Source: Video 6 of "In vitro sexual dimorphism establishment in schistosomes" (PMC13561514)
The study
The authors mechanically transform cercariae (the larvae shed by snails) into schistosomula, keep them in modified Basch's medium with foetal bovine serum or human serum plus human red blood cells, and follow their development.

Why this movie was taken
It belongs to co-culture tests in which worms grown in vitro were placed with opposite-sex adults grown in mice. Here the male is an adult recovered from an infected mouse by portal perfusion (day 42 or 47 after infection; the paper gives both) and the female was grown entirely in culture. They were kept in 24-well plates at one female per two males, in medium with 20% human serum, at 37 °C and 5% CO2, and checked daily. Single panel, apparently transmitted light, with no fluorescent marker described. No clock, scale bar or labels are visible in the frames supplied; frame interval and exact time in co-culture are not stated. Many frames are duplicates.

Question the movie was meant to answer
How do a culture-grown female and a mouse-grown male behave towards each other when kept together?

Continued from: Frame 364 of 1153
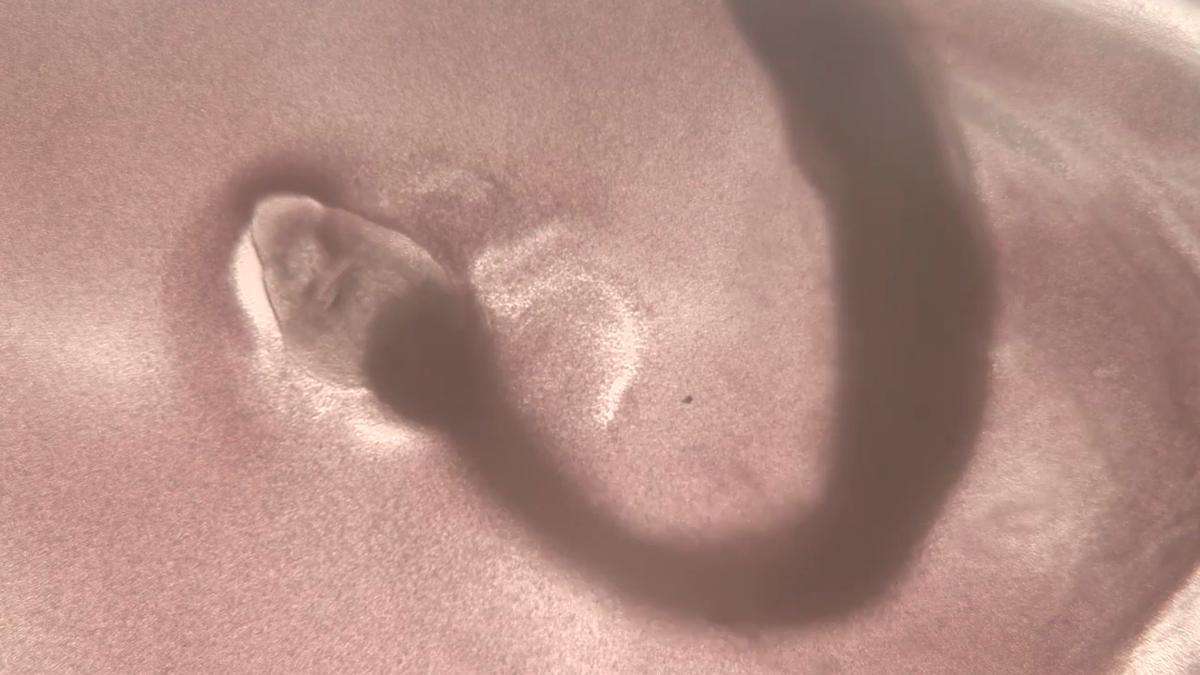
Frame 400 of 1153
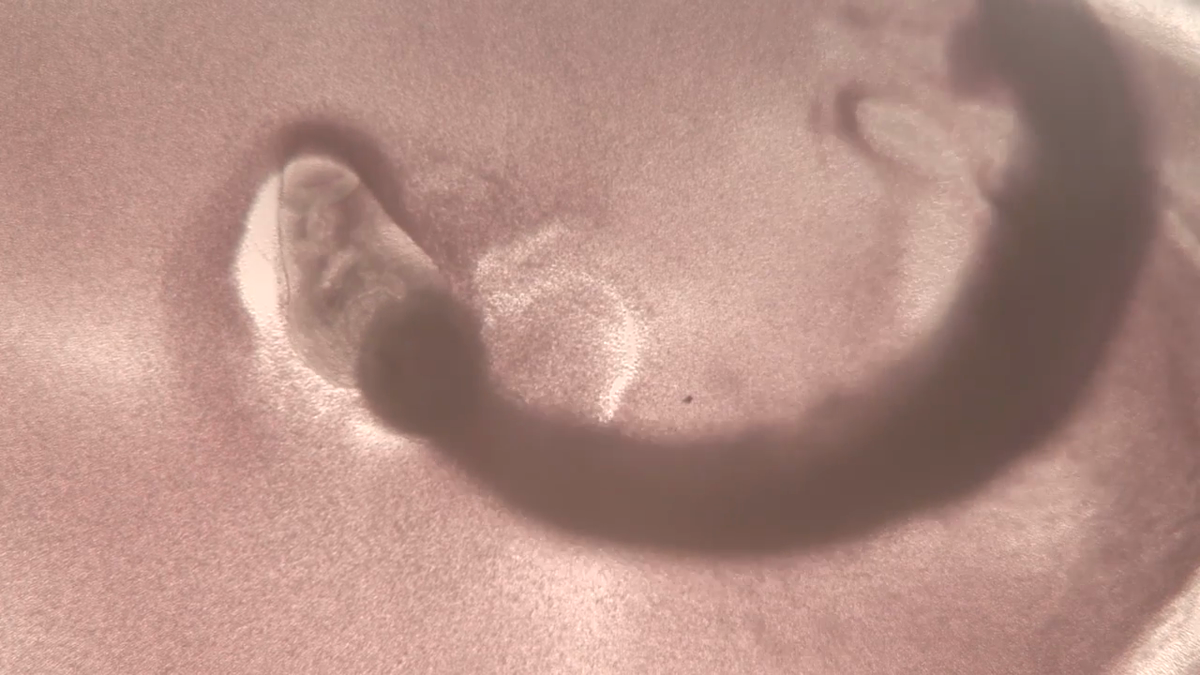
The worm opens its U into a shallower arc, and its trunk peels a thin, looped fold off the red-cell layer. For most of the interval the trunk only shifts gradually outward, its inner edge roughening slightly. Small, thin coils then appear there, and as the trunk swings away quickly at the end they spread into a wider loop that still meets its edge. The loop's far bend keeps its place while the trunk moves off, so it belongs to the layer rather than to a body carried by the worm. It is probably a rolled ridge of red cells, or a film of mucus with cells stuck to it, lifted where the trunk had been resting. A slender female would be expected to bend by herself or be dragged along, and neither is seen.

Meanwhile the front trunk thickens, so longitudinal muscles are probably shortening the stretch seen before. The head turns and lengthens within its hollow, its anchor probably intact. The female's front end is still out of sight at the neck.

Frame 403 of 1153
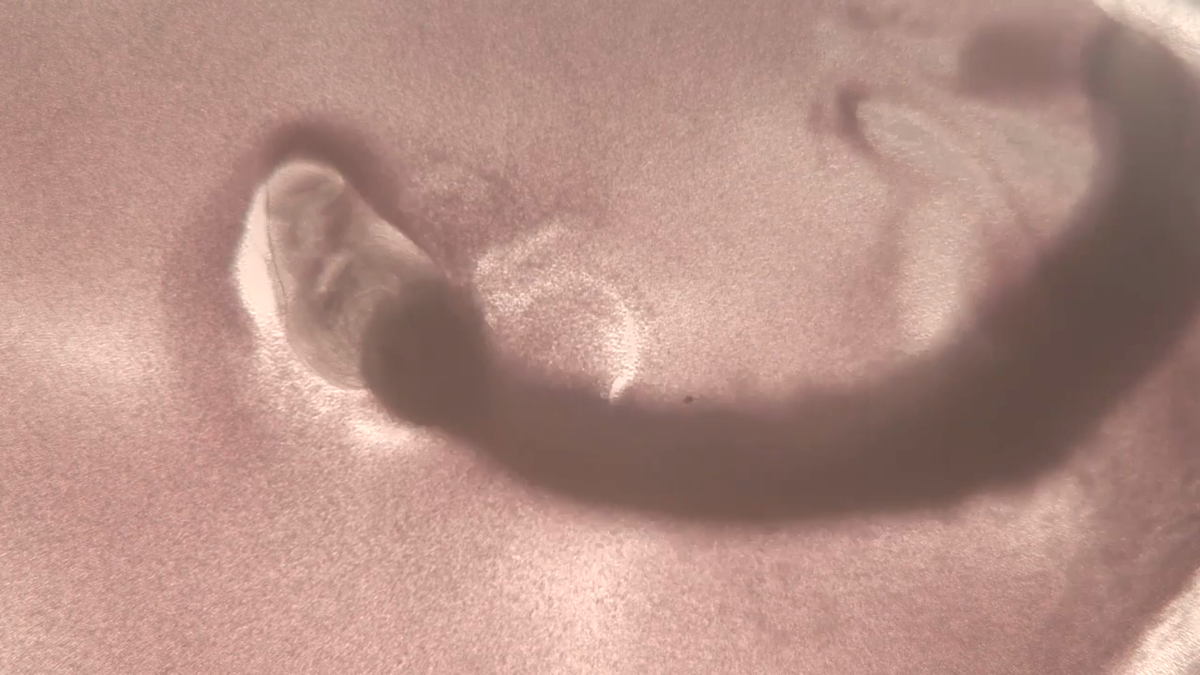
The worm whips its rear trunk outward in a brief, fast move, pulling clear of the loop in the red-cell layer. The loop's far bend stays fixed while the trunk withdraws, leaving a pale patch crossed by a faint line where the trunk's edge had been. A female held in the canal would probably have been dragged along or stretched, so this supports a ridge of red cells pushed up by the trunk, although a slack, stuck strand remains possible.

A blunt, paler lobe near the rear also keeps its place and now stands out from the trunk. It could be the male's own tail folded back or part of a partner, because the connection is blurred.

The arc opens as the middle trunk shifts inward, so the longitudinal muscles on the inner side are probably relaxing while those on the outer side shorten. The head turns slightly and blunts in its hollow. The female's front end does not reappear beside the neck.

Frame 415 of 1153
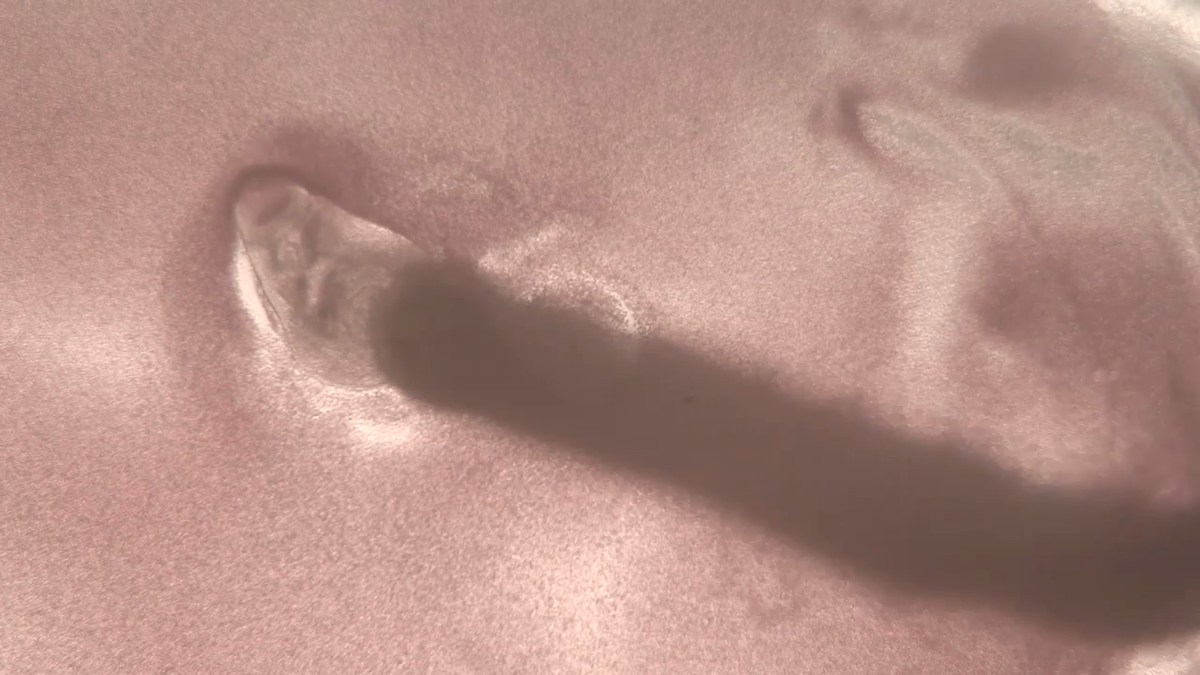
The worm unfolds its curl into an almost straight line. The front trunk swings back towards the crescent while the rear swings the opposite way, quickly at first and then more slowly, and the remaining bend shifts towards the tail. Longitudinal muscles that held the inner side of the curl are probably relaxing as those on the outer side shorten. The head turns and its tip narrows, but its base stays beside the neck, so the front end probably still anchors the movement.

The departing rear trunk leaves the loop and nearby pale and dark bands in place. With no trunk holding them, these look like tracks swept through the red-cell layer. The blunt lobe also stays behind as a diffuse dark patch, so my suggestion that it was the male's folded tail was wrong; it is more likely a heap of red cells. No slender body is left on the floor or trails from the trunk. The female whose front end showed earlier has therefore not been seen to separate, and she may still lie under the male or in his canal.

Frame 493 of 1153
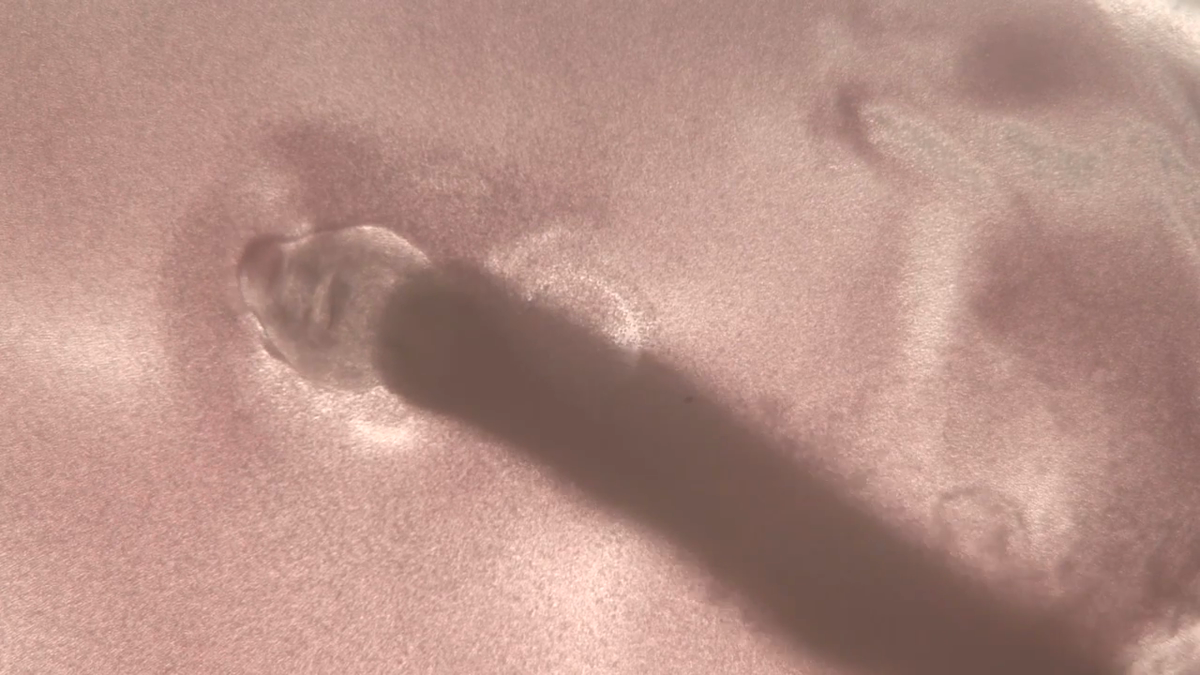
The worm contracts its head and resumes the trunk swing after a near pause. Its trunk first straightens a little further, then barely moves for much of the interval. Late on, the rear swings away from the crescent, fairly quickly, and the head tip draws back into a rounder, shorter shape. Longitudinal muscles probably shorten the head, while uneven shortening along the trunk drives the swing.

The retracting tip leaves a pale gap at its former edge, yet the neck stays in place. The oral sucker at the tip is therefore unlikely to be the only anchor; the ventral sucker, just behind the head, may be holding the floor, though it cannot be seen.

The departing trunk also exposes a small ring with a thin, dark rim. It stays behind rather than following the trunk, which fits folded red cells or shed strand material better than a female held in the canal. The female's front end does not show beside the neck, so this interval says nothing new about whether she is still held.

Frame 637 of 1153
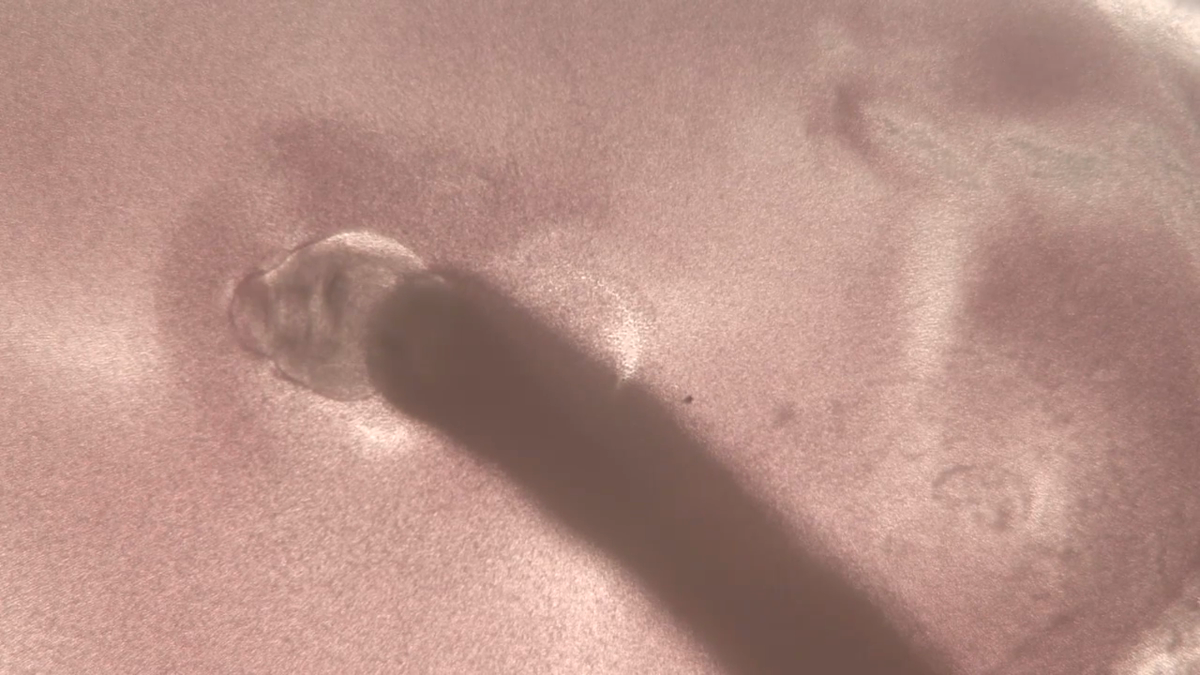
The worm completes its rear swing early, then holds its trunk nearly still while its front end works independently. The trunk moves away from the crescent quickly at first, then slows and only rocks slightly, so longitudinal muscles on its two sides are probably now close to balance. During this pause the head tip narrows and pushes forward, holds briefly, then draws most of the way back. Circular muscles probably squeeze the tip longer before longitudinal muscles shorten it. The neck stays in place throughout, which supports an anchor behind the oral sucker, probably the ventral sucker. The oral sucker could be probing the red-cell layer, but no attachment or swallowing can be seen.

The departing trunk fully uncovers the stationary speck, supporting my view that the trunk rides above the floor. The small ring also stays put without crawling, so it is more likely disturbed red cells or shed material than a live female. The female's front end stays out of sight under the male.

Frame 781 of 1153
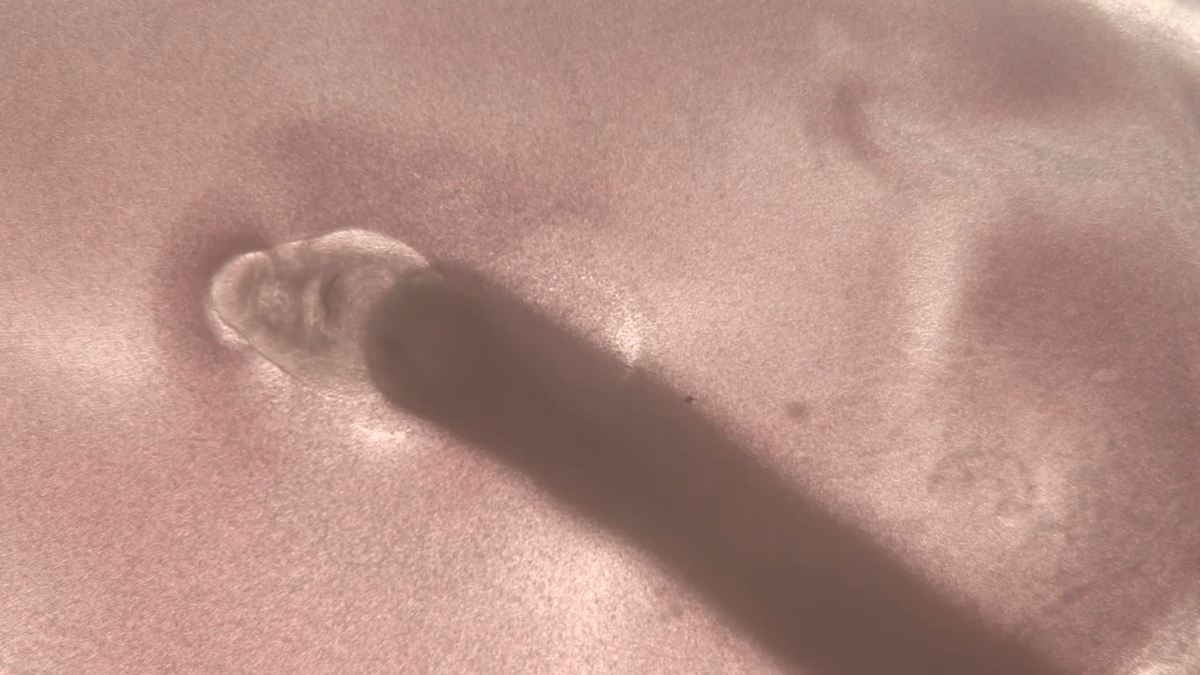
The worm pushes its oral sucker forward and reverses its trunk swing, while its neck still holds in place. For about the first third of the interval the head stays short with a narrow tip. The tip then swells fairly quickly into a smooth, pale-rimmed bulb, which turns slightly to one side and broadens as the head lengthens. Circular muscles probably squeeze the head forward, while muscles in the sucker wall reshape the cup.

The red-cell layer darkens just ahead of the bulb, probably because the advancing tip crowds cells there. The oral sucker is therefore probably pressing on the layer, but no red cells can be seen entering the mouth, so feeding is not shown.

The trunk meanwhile drifts back towards the stationary speck and reaches its edge, the rear moving furthest. This again suggests shifting longitudinal-muscle tone around an anchor behind the oral sucker. The small ring loosens slightly without crawling, which still suggests disturbed material. The female's front end remains hidden, so her state cannot be judged here.

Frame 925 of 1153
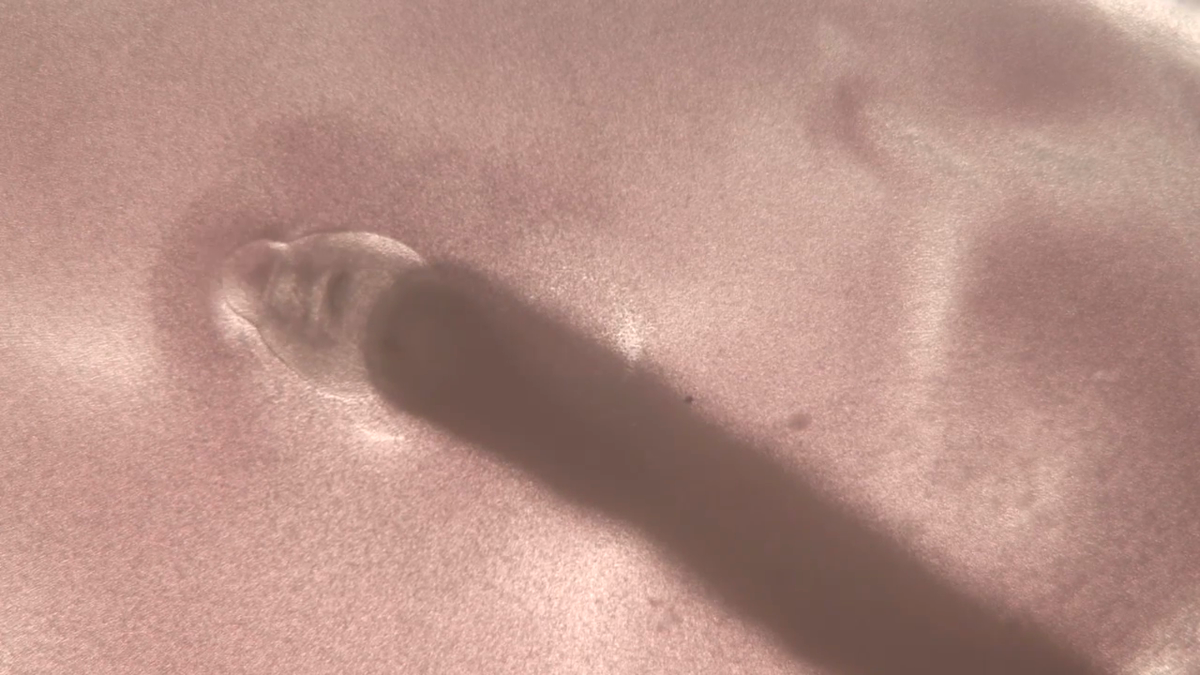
The worm eases its oral sucker back from the red-cell layer in two steps and lets its rear trunk drift slowly onward, with its neck still anchored. The broad bulb at the head tip narrows early, swells again for a short while around the middle of the interval, then draws back into a small knob set off by a constriction. Longitudinal muscles in the head are probably shortening while the sucker wall contracts, and the brief return suggests repeated probing. The dark crowding of cells ahead of the tip fades as it withdraws and a pale gap opens where the sucker had been, supporting my view that it had been pressing there. No cells are seen entering the mouth, so this could be probing as well as feeding.

The rear trunk moves gradually towards the small ring, a much gentler bend than the earlier whips. The ring breaks up and nearly disappears before the trunk reaches it, while the nearby speck stays distinct. It was therefore probably loose red cells or shed material rather than a coiled female. The female's front end is still not visible beside the male's neck.

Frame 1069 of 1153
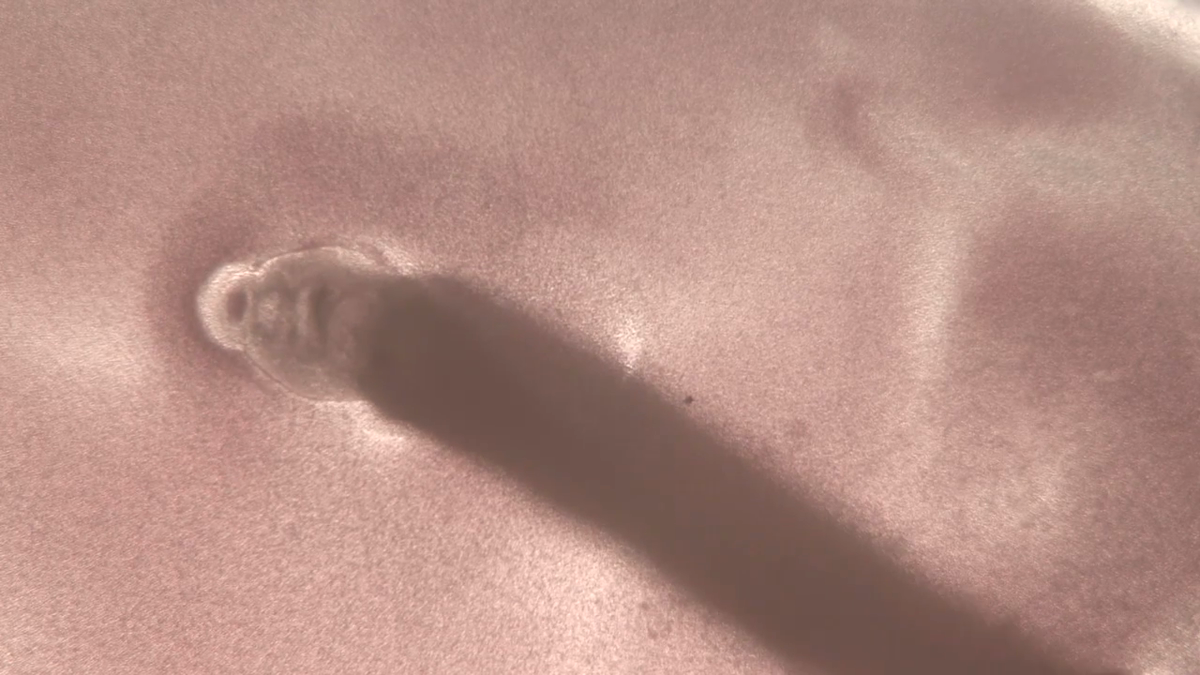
The male pushes his oral sucker out again and opens the cup, and then his neck shifts for the first time in a long while. Early on, the small knob at the head tip swells and advances into a rounded, bright-rimmed bulb. From about the middle of the interval a dark oval is clear inside it, probably the sucker cavity or mouth opening. Circular muscles probably squeeze the head forward while muscles in the sucker wall spread the cup. The red-cell layer darkens ahead of the bulb as it did during the earlier push, so this is probably repeated probing or attempted feeding, though no cells can be seen entering.

Late in the interval, within a few frames, a pale, rounded lobe comes out in front of the dark neck and lies across the back of the head. It is about as wide as the oral sucker, far wider than the female's small cup, so it is probably the male's ventral sucker turning, and perhaps letting go of the floor. The trunk's rounded shoulder flattens and moves slightly forward at the same moment. If so, the anchor behind the head is loosening while the oral sucker takes hold. The rear sways away and back beforehand, as muscle tone shifts between its sides. The female is not recognisable here.

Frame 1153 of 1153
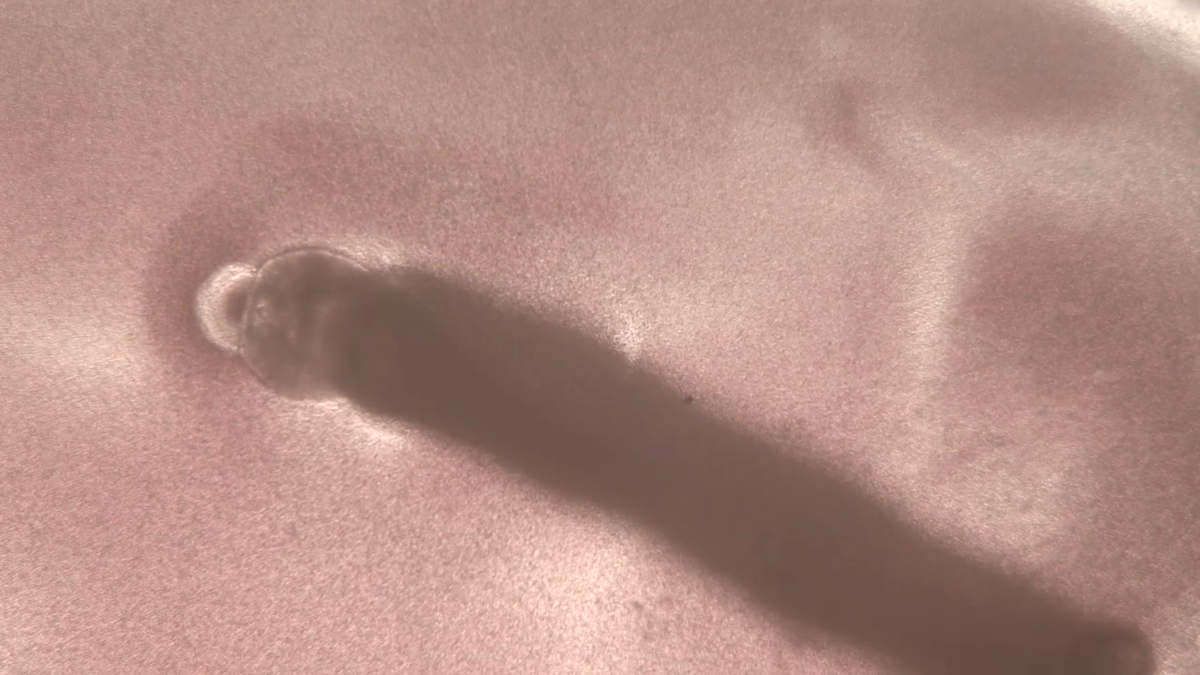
The worm keeps its oral sucker extended while the head behind it shortens, and its rear drifts slowly round until a blunt end comes into view. The bright-rimmed cup barely moves, but the translucent head grows rounder and darker, and its front margin partly overlaps the dark cavity. The opaque trunk creeps forward over the head, and the pale lobe in front of the neck narrows and blurs as it does. Longitudinal muscles are probably drawing the body towards the sucker, which could be holding the floor. If the lobe was the ventral sucker letting go, this would be the start of a looping step, with the oral sucker taking over as anchor, though tilting of the neck could look similar.

The trunk meanwhile reaches the stationary speck in a gentle bend, probably as muscle tone shifts between its sides. The rounded patch with a paler centre at the rear is probably the tail tip, as it looked during the curl; no second body trails from it.

The movie ends with the male anchored and probing, and the female out of sight. Her front end showed clearly at his neck earlier and was never seen to leave him, so she is probably still held, but these last frames cannot show it.

